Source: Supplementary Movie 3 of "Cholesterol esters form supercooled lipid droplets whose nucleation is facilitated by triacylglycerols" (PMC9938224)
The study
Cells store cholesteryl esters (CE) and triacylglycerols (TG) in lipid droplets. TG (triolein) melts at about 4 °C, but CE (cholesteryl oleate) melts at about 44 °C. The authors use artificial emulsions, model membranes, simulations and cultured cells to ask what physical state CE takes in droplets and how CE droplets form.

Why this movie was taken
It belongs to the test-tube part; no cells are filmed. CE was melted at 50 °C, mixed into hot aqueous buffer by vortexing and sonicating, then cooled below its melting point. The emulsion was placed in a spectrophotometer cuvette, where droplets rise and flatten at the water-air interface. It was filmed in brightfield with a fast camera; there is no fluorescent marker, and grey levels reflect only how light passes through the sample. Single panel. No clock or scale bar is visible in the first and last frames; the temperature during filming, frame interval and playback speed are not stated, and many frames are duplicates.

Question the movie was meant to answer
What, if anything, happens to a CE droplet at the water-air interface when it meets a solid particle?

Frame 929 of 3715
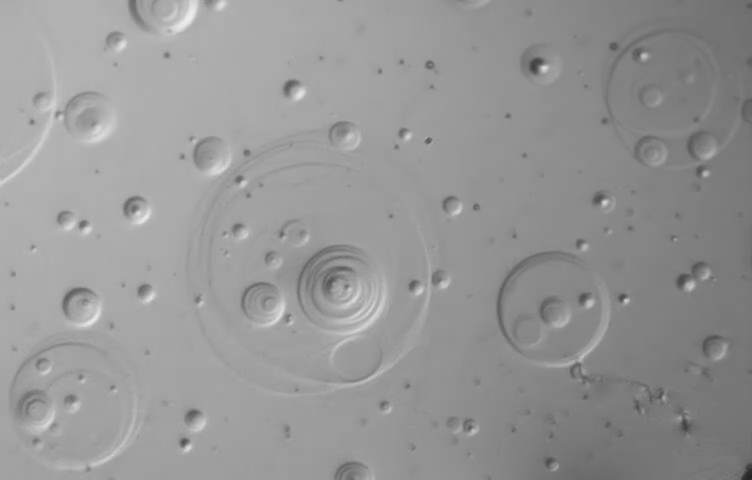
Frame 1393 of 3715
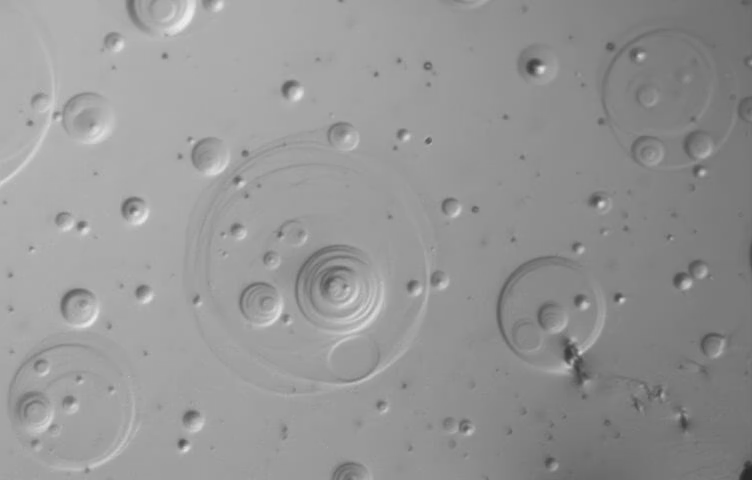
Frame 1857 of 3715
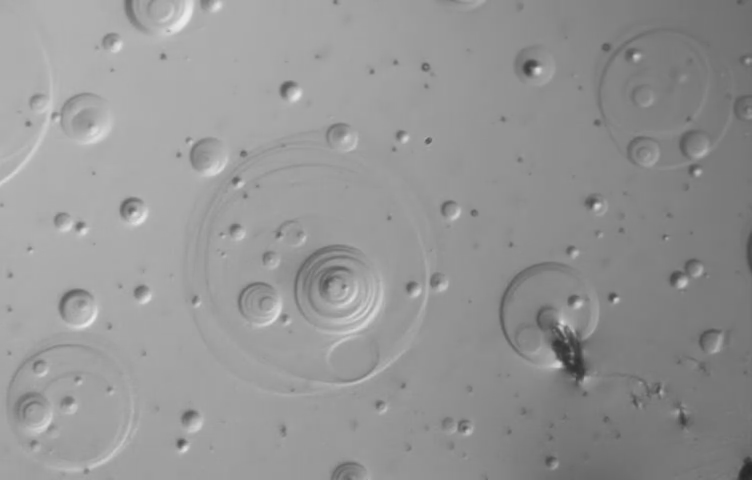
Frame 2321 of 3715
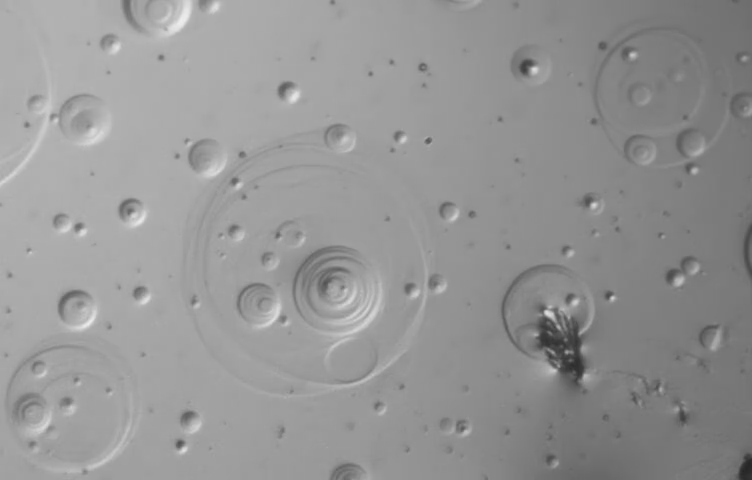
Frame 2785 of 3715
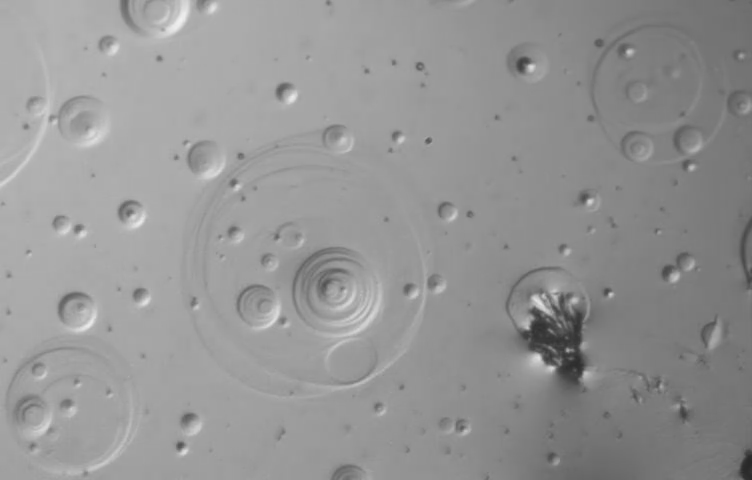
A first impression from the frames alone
Two solidifying bodies in the same bath show different solid forms and very different growth speeds. The lens becomes a dark, coarse, branched fan from about 1061 to 3360. The much smaller droplet above the debris changes over a similar number of frames (about 590-3209), yet stays smooth and translucent: one corner, then a straight internal edge, a spindle, and finally a curved sliver. Its solid boundary therefore moves several times more slowly, in distance per frame, than the fan front. Crystals can grow as a slow faceted plate or as a fast polycrystalline spherulite depending on nucleus, orientation, purity and polymorph. Which applies here is inference. The small body might be one crystal while the fan is many, or the two might be different CE phases. If so, the seed would decide what kind of solid a droplet becomes as well as whether it solidifies.

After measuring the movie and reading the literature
One melt froze as slow sliver, fast fan
In one dish of undercooled cholesteryl ester, one small droplet slowly froze into a straight-edged sliver while one large neighbour froze several times faster into a dark fan, but that fan started from a tiny droplet that had itself begun with a straight edge, so the two shapes need not be two kinds of solid.

The tests that would settle this, polarised light, diffraction, temperature and replicates, cannot be run on this movie, and the one check available here, directional growth inside the fan, did not favour my explanation.

Cholesteryl ester cooled below its melting point can stay liquid until a solid touches it. The first reader saw two bodies solidify differently: a large lens became a dark fan, and a small droplet above the debris became a pale sliver. The proposal was that the seed decides which solid forms.

The contrast is real, for one body of each kind. After drift removal, the small droplet is stable to about frame 600, then gains a corner, a straight sweeping edge and a spindle shape; its liquid is gone by about 3200-3300. The edge moves 0.003 px per frame early and 0.006 late, against 0.0004 before onset. Part of this is the body shifting; thickening averages 0.003. The fan front moves 0.026-0.032 px per frame, about four to eleven times faster. The straight edge and lasting remnant mark a solid, not a skin.

A third body weakens the seed idea. The even smaller droplet between debris and lens shows the same corner, straight edge and spindle from about 600 to 1000. Its tip meets the lens rim, and the fan starts there. So in the single handover visible, the fan's precursor also began straight-edged. The fan's margin has bright straight-sided blades, and the pale sliver grew a dark spike late.

I favour one solid in two growth geometries, at about 60%. Several facts count against it. The fan advanced almost as fast sideways as forwards. The bridge spindle looked dark, and its liquid vanished in some 650 frames, not 2,500, though it may have drained into the lens. Its measured edge speed may be a tracking failure. A host effect is a serious rival: 2 of 2 small droplets began straight-edged and 2 of 2 lenses went dark. A different crystal phase is not excluded.

The paper reports seeded crystallisation and shows the lens in Fig 1C, which apparently crops out the small droplet. I found no comparison of forms or speeds in the passages read. The nearest paper is the source itself; spherulites of similar sterol esters and simulations with several growth forms in one substance make the contrast ordinary. What is left as new is the sliver, the bridge droplet's straight-edged start and the speed ratio, in one movie. Sampled frames of the other two movies show no solidifying body.

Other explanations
1. Host effect as the main cause (about 20%): spread lens versus compact droplet, differing in thickness, liquid-crystal alignment or impurity. FOR: straight-edged start in 2 of 2 small droplets, dark form in 2 of 2 lenses. AGAINST: size, flattening and seed history are confounded; the bridge lost its liquid faster despite being smallest.
2. Different CE polymorph or phase (about 14%). FOR: different texture, tone and speed; the bridge spindle was dark like the fan. AGAINST: the fan's precursor also began with a straight edge. Not excluded; phase could also switch on entering the lens.
3. Wetting or dewetting skin, not a solid (about 3%). AGAINST: corner, persistent straight edge, tip projecting past the liquid outline, static remnant.
4. Drift, focus, codec or display (about 3%). AGAINST: edge flat before 600 and nearly flat after 3200 under the same registration. Speeds near 0.003 px/frame rest on long averages.
Seed identity deciding the solid, the first reader's proposal, is a form of rival 2: not supported by the 1 visible handover, not excluded. The small droplet's seed is not visible.

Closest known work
NEAREST: PMC9938224 (source, opened): same movie and seeded crystallisation. Left as new: the small sliver, the straight-edged start of the bridge droplet, and the speed ratio of about 4-11, each from one movie.
PMC7729458 (opened, passages): sitosteryl esters, near relatives of CE, form spherulites from the melt, with texture and size depending on the chain; cites a metastable mesophase and a monolayer crystal for cholesteryl oleate. Differs: bulk between glass, no droplets, no sliver versus fan.
PMC10217044 (opened, passages): simulated faceted, dendritic and spherulitic growth depending on undercooling, seed type and crystallite interactions. Differs: modelling, no lipid or droplets.
PMC10011067 (opened, passages): review of cholesterol crystals in plaques; unesterified cholesterol, not relevant to growth form.
PMC4726256 (search abstract only): frost spreading between supercooled water droplets by ice bridges.
PMC11714234 (search abstract only): cholesterol, not ester, crystals on lipid droplets.
PMC8295350 (search abstract only): spherulitic quartz films of single-crystal fibres.

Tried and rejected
First bridge-droplet coordinates were wrong (crop); corrected in a check. Dark-threshold fan fits were poor and were replaced by a gradient line search, which failed on 1 of 3 fan paths and may have failed on the bridge edge. Anisotropy inside the fan was looked for and not shown. A dark-pixel count in the other movies was dominated by illumination and shading, so is not used as a control. The right-edge lens front could not be measured because it leaves the frame. The mp4 frame rate could not be read. Ten searches found no nearer paper than the source; older classics are probably outside this collection.

